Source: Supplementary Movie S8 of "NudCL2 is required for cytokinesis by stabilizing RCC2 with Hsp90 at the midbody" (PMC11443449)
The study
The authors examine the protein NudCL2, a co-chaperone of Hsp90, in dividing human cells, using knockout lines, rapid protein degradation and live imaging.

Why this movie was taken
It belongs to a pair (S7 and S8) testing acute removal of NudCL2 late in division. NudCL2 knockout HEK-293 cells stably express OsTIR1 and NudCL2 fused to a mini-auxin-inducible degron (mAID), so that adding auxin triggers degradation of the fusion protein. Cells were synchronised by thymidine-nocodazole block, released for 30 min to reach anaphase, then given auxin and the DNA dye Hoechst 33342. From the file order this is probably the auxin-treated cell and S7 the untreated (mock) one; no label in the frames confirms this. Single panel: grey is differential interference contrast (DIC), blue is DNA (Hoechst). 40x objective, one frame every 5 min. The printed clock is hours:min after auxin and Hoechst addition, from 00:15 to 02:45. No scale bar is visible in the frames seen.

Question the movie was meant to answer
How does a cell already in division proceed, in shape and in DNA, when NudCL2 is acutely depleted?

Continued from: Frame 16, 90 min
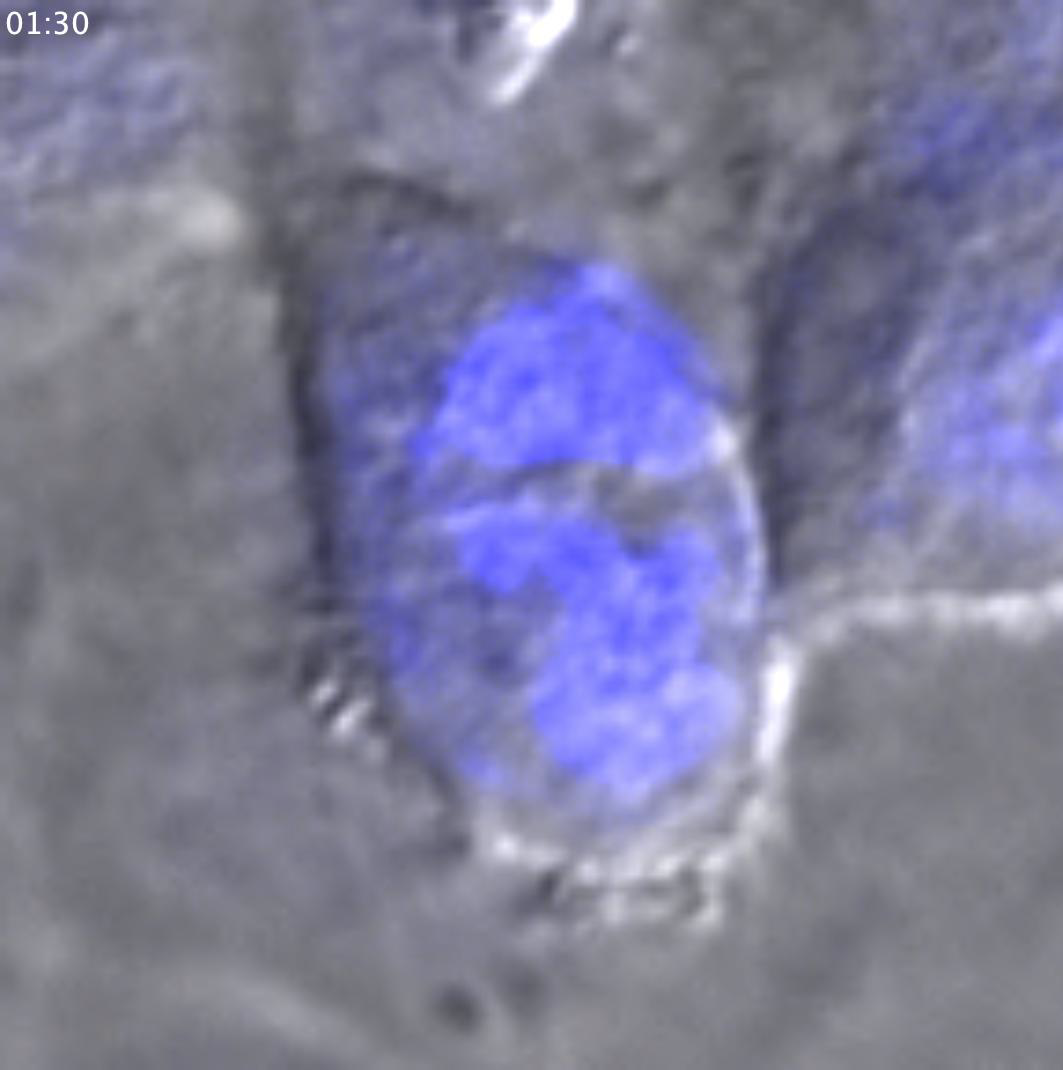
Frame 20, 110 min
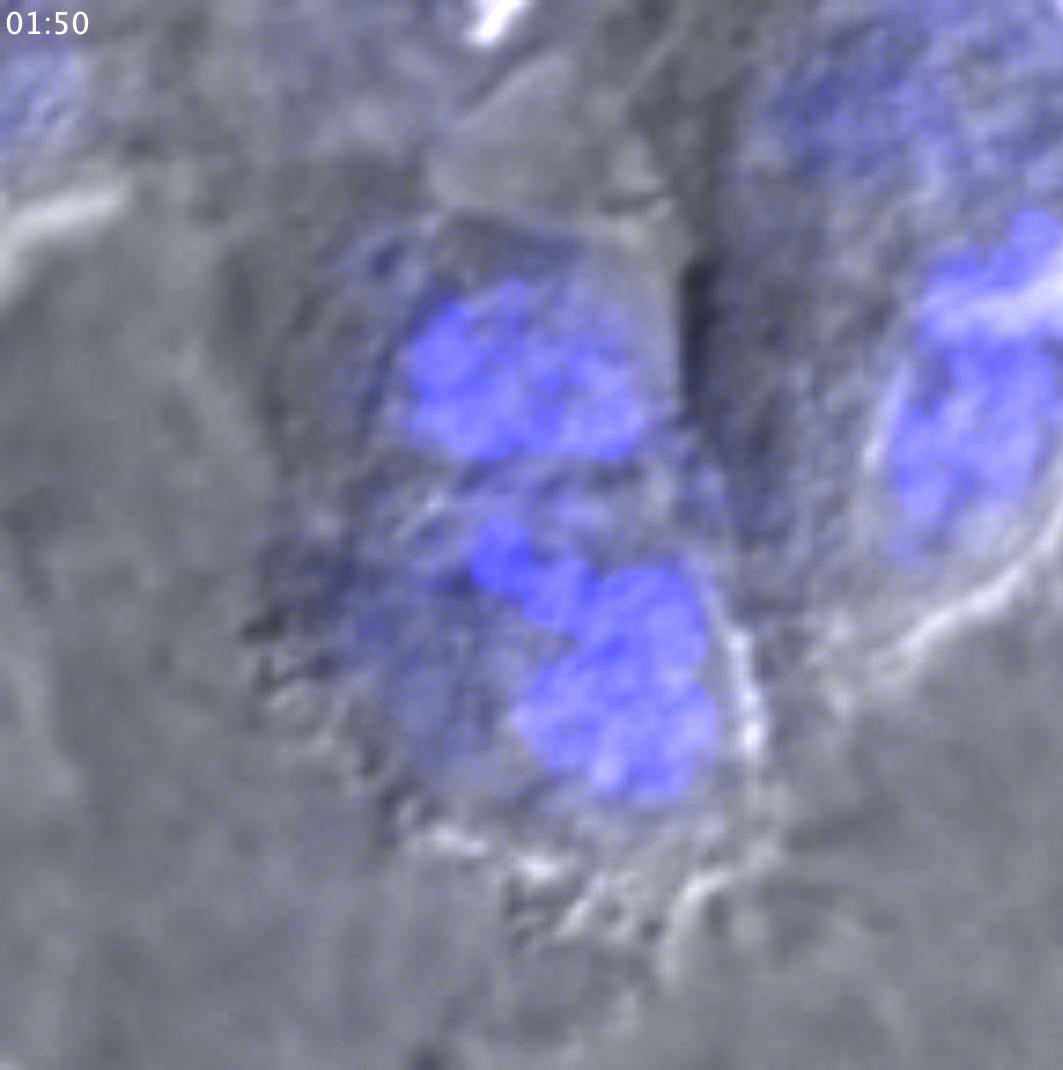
The cell keeps flattening into interphase form, with two distinct nuclei in what may be one cytoplasm. The smooth, bright rim breaks up from about 105 min into irregular, ruffled margins, and DIC relief softens as the body thins, probably through new adhesions and actin-driven protrusion. The edge between the nuclei is hard to follow at 95 to 100 min, but at 105 min a line extends past the DNA to the free flank before fading again at 110 min. A nuclear margin should not extend past the DNA, so a partial or complete membrane between the two halves is again possible. A small shoulder on the neighbour-facing flank, level with the gap, fits that too.

The nuclei look almost joined at 95 min, then separate again, so they probably overlapped rather than fused. Neither is a simple block. The wedge-shaped one has two dim lobes reaching away from its partner, probably arms lying out of focus. The other stays lobed throughout, with a narrow arm reaching toward its partner. That persistence makes rotation alone a weaker explanation; trailing anaphase DNA enclosed in the envelope could produce such lobes, but uneven nuclear reassembly could too.

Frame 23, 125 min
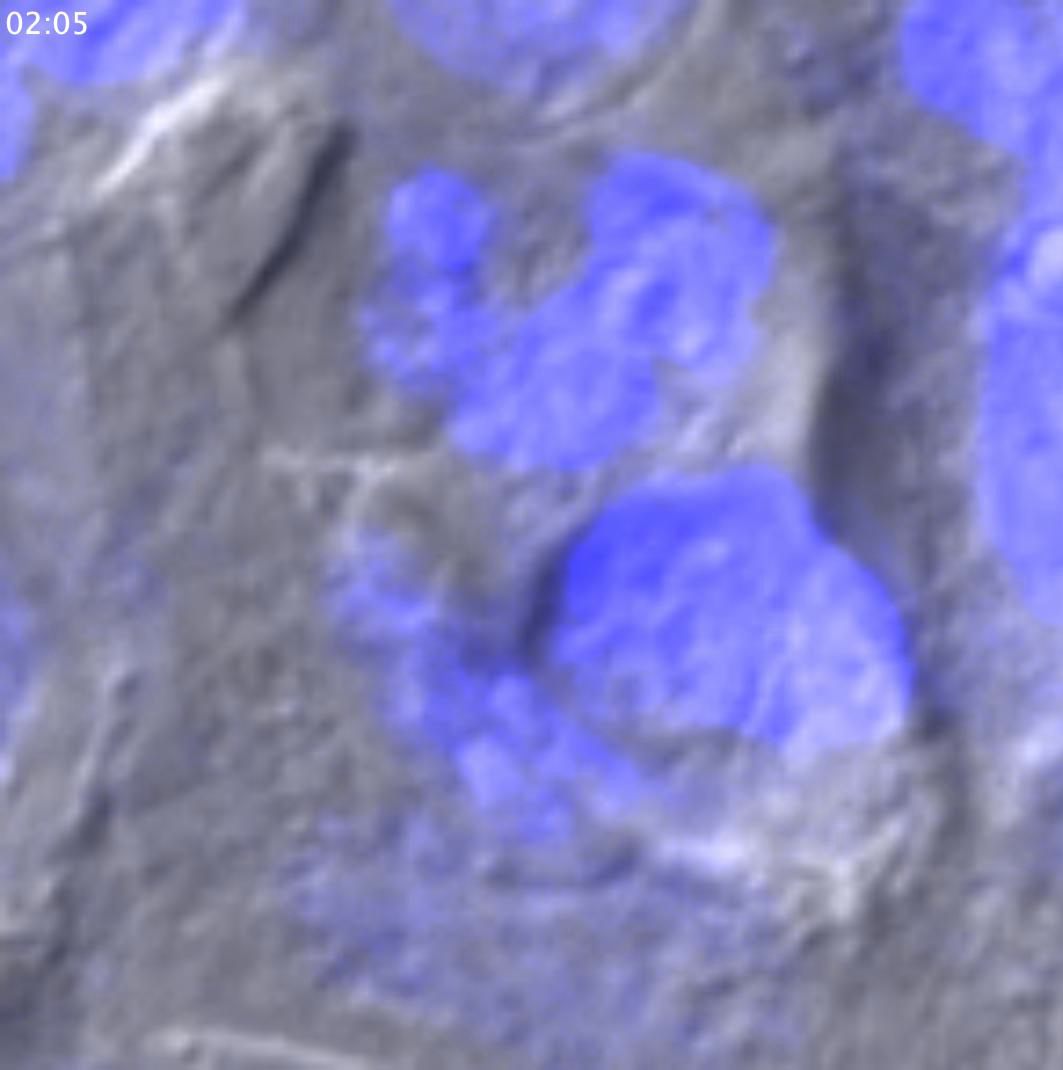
The two halves of the cell begin to look different in height while both keep their nuclei: at 115 and 120 min a shaded step crosses the body between the nuclei, from the free flank to the neighbour-facing one. The half with the lobed nucleus probably stands higher while its partner flattens. The step could be a daughter's cortex or a ridge in one unevenly spread cell, so an undivided cytoplasm is less secure than it looked at 110 min. The lobed nucleus fills in, consistent with continued decondensation. The other dims because it leaves the focal plane: at 120 min it is a bright base with two faint arms.

At 125 min focus and field jump and those two arms become sharp. The same nucleus is now a deeply indented horseshoe, so its indentation already existed and did not form in five minutes. The large rounded body in the expected position beside it is probably the former lobed nucleus, seen at another level. Uneven envelope reassembly or enclosed lagging DNA could explain the horseshoe. An irregular strip of DNA curves beside the rounded nucleus where 120 min showed only diffuse haze, so it probably belongs to an overlapping cell at another depth. Two nuclei can therefore be followed across the jump, but a shared cytoplasm cannot be confirmed.

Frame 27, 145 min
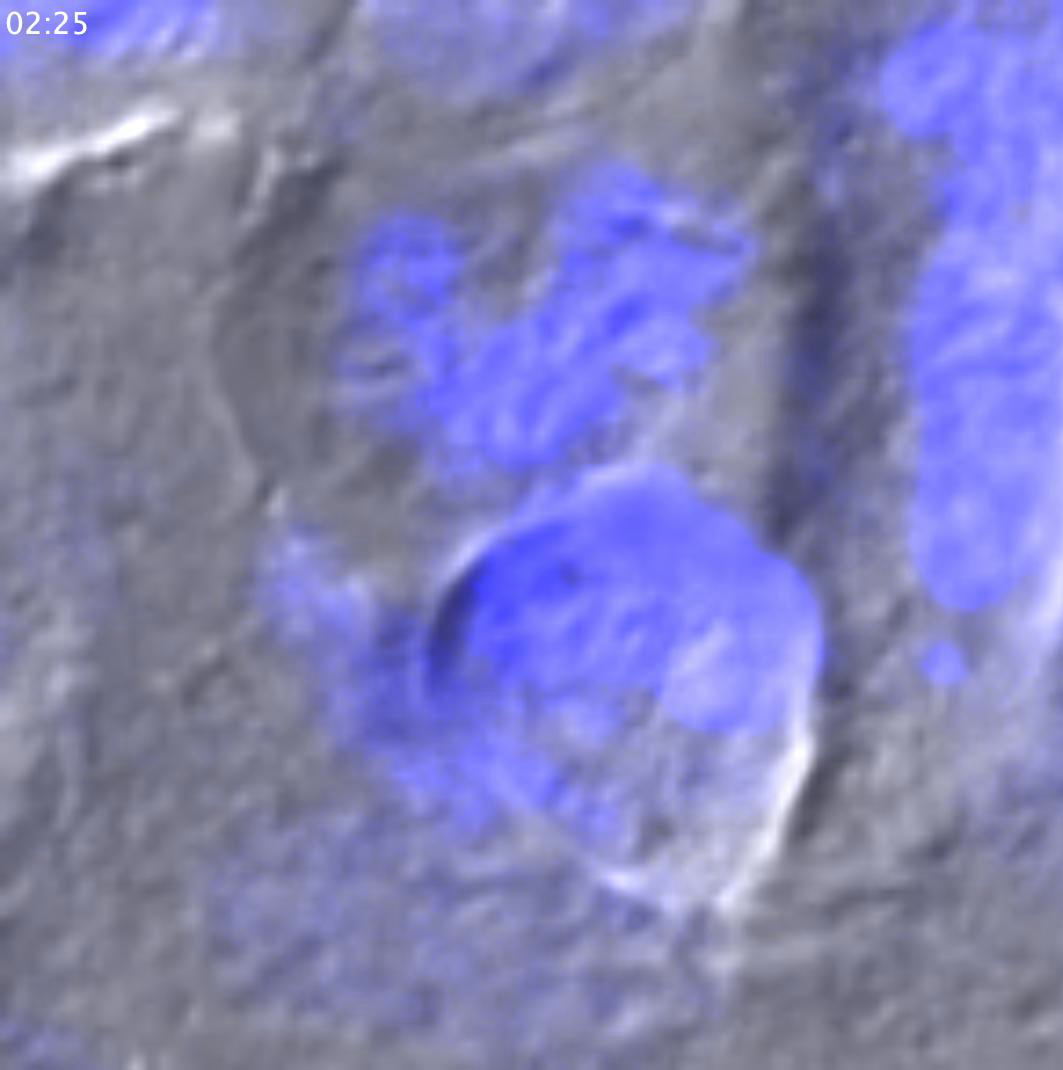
The horseshoe-shaped nucleus keeps its deep indentation throughout and is smooth-edged at 140 min, so it is a lobed interphase nucleus rather than chromosomes still being gathered. The 135 min image is an exact repeat of 130 min and adds no evidence. In other cells, lagging or bridged DNA enclosed in the reforming envelope can leave such a shape, but nothing here ties it to the weak trailing signal of anaphase.

At 140 min the focal level brings out four DNA bodies. The irregular strip becomes a smooth, elongated nucleus, with an oval one beside it; both probably belong to overlapping neighbours at another depth.

The large rounded nucleus sits in a domed body whose sharp rim encloses a DNA-poor pocket as early as 130 min and, by 145 min, curves between it and the horseshoe nucleus. A nuclear envelope would not extend past the DNA, so this looks like cell cortex. By position the body is the other half of our cell, and its edge continues the step seen at 115 to 120 min. It may therefore be a daughter that has not flattened and has its own membrane, or a domed part of one cell. This weakens the binucleate reading. Focus shifts leave its true height uncertain.

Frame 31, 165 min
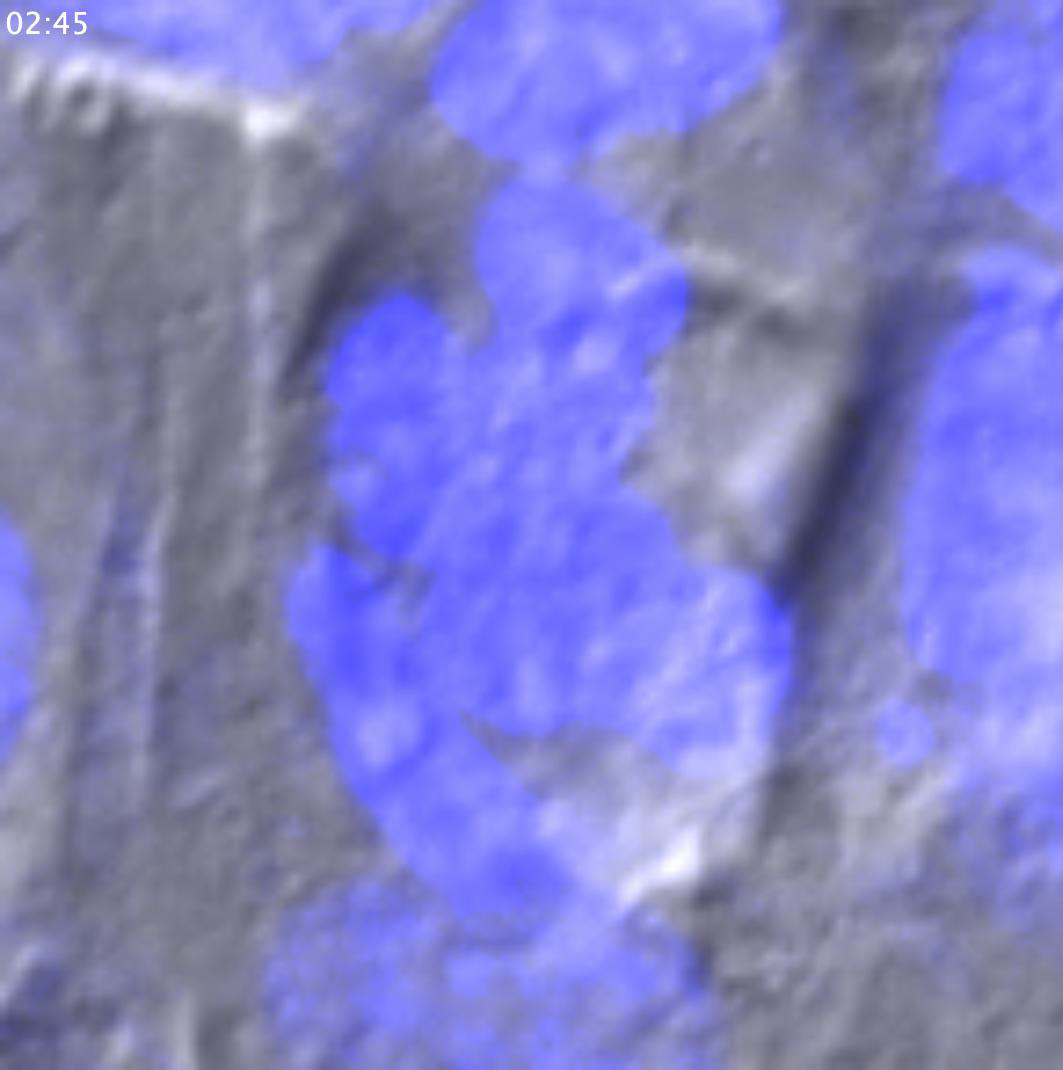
The cell ends the movie in interphase, with two nuclei pressed together and no visible abscission. The horseshoe nucleus smooths and fills out by 150 min, as expected for a decondensed nucleus, though softer DIC focus and brighter Hoechst also contribute. It keeps its notch, supporting a lasting lobed shape. It then shifts against the rounded nucleus, and by 155 min their signals merge; overlap is likelier than fusion.

The rim between them is still clear at 150 min but gone from 155 min, while the bright edge at the far end shrinks to a corner by 165 min. The domed half is therefore probably flattening to the level of its partner, or its cortex is hidden by overlap. Losing this edge softens my 145 min case for a separate daughter without proving shared cytoplasm.

A small round Hoechst body persists beside a neighbour's nucleus, probably a micronucleus. In the companion movie S7 the two daughters spread as clearly separate cells with a gap opening between them by 105 min; here the two nuclei never move apart. Early furrow regression and a binucleate outcome remain the likeliest reading, but a partial or complete membrane between the halves is not excluded. Confirming it needs a membrane marker, and attributing it to NudCL2 loss needs many cells.

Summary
Dividing cells pull sister chromatids apart on the spindle while RhoA-driven actomyosin, guided by the central spindle, furrows the cortex between them; abscission then cuts the remaining bridge. NudCL2 helps Hsp90 stabilise client proteins, among them cohesin subunits (PMC6339671) and the myosin II heavy chain myosin-9 (PMC7360774), so its degradation could weaken one of these steps.

This HEK-293 cell was in early anaphase at 15 min, separated its chromatin into two plates by 20 min and furrowed deeply, mainly from one side, by 25 min. The neck was still about half a daughter's diameter at 35 min. The notches became shallower at 40-45 min and by 50 min had apparently opened out, leaving both chromatin sets in one oval outline. From 65 min the cell began to respread, and its chromatin broadened into two smoother bodies, consistent with nuclear reassembly. Respreading continued without a second furrow, but at 115-120 min a shaded step crossed the cell between the nuclei. After an abrupt change of view at 125 min the same two nuclei can be recognised: one is a horseshoe whose arms had been out of focus, the other is rounded and sits in a domed, rimmed body. That rim disappeared from 155 min, and by 165 min the nuclear signals overlapped. No abscission was visible.

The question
The movie answers partly. If this is the auxin-treated cell, acute NudCL2 depletion begun around anaphase did not prevent chromatid separation or furrow ingression (15-25 min), but the cell then seemed to lose its furrow (40-50 min) and left mitosis with two nuclei in one outline, probably binucleate. The companion movie S7, probably the mock, supports this contrast: it furrows on the same schedule, shows a full edge between its daughters by 30 min, and the daughters spread apart as separate cells. Both cells' chromatin sets draw closer after anaphase, so that movement is not evidence of failure. Two cautions remain. The change at 50 min coincides with a focus jump, and the step at 115-120 min and rim at 130-150 min could be a membrane between the halves. Trailing Hoechst signal at 25-35 min hints at lagging or bridged DNA without establishing it. NudCL2 level was not visible, and one cell per condition cannot establish cause.

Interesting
First, the furrow ingressed deeply, then apparently failed before a midbody bridge was visible. This would point to ring maintenance or anchorage to the central spindle rather than furrow initiation or abscission. In human mammary cells, binucleation caused by persistent chromatin bridges came 4.6-12 h after anaphase onset (PMC3343085), so opening within about 35 min fits that late route poorly. Confidence is moderate. Imaging a membrane marker with tagged anillin, myosin II and MKLP1, with and without auxin, would show which is lost first.

Second, both nuclei were misshapen: one was lobed from about 75 min, and the other was a horseshoe that was already present, out of focus, by 120 min and probably earlier. Trailing anaphase DNA enclosed in the envelope could cause this, as could uneven envelope reassembly. Confidence is moderate for the shapes and low for the cause. Continuous three-dimensional imaging of H2B and lamin, with staining for ultrafine bridges, would test it.

Third, the neighbouring pair also lost its notch by 65 min, and a small Hoechst body lay beside another nucleus at 145-165 min. Division errors may be widespread, but daughters spreading together, earlier errors, nocodazole and Hoechst illumination are alternatives. Confidence is low. Scoring many cells against mock, unsynchronised and dye-free controls would separate these.

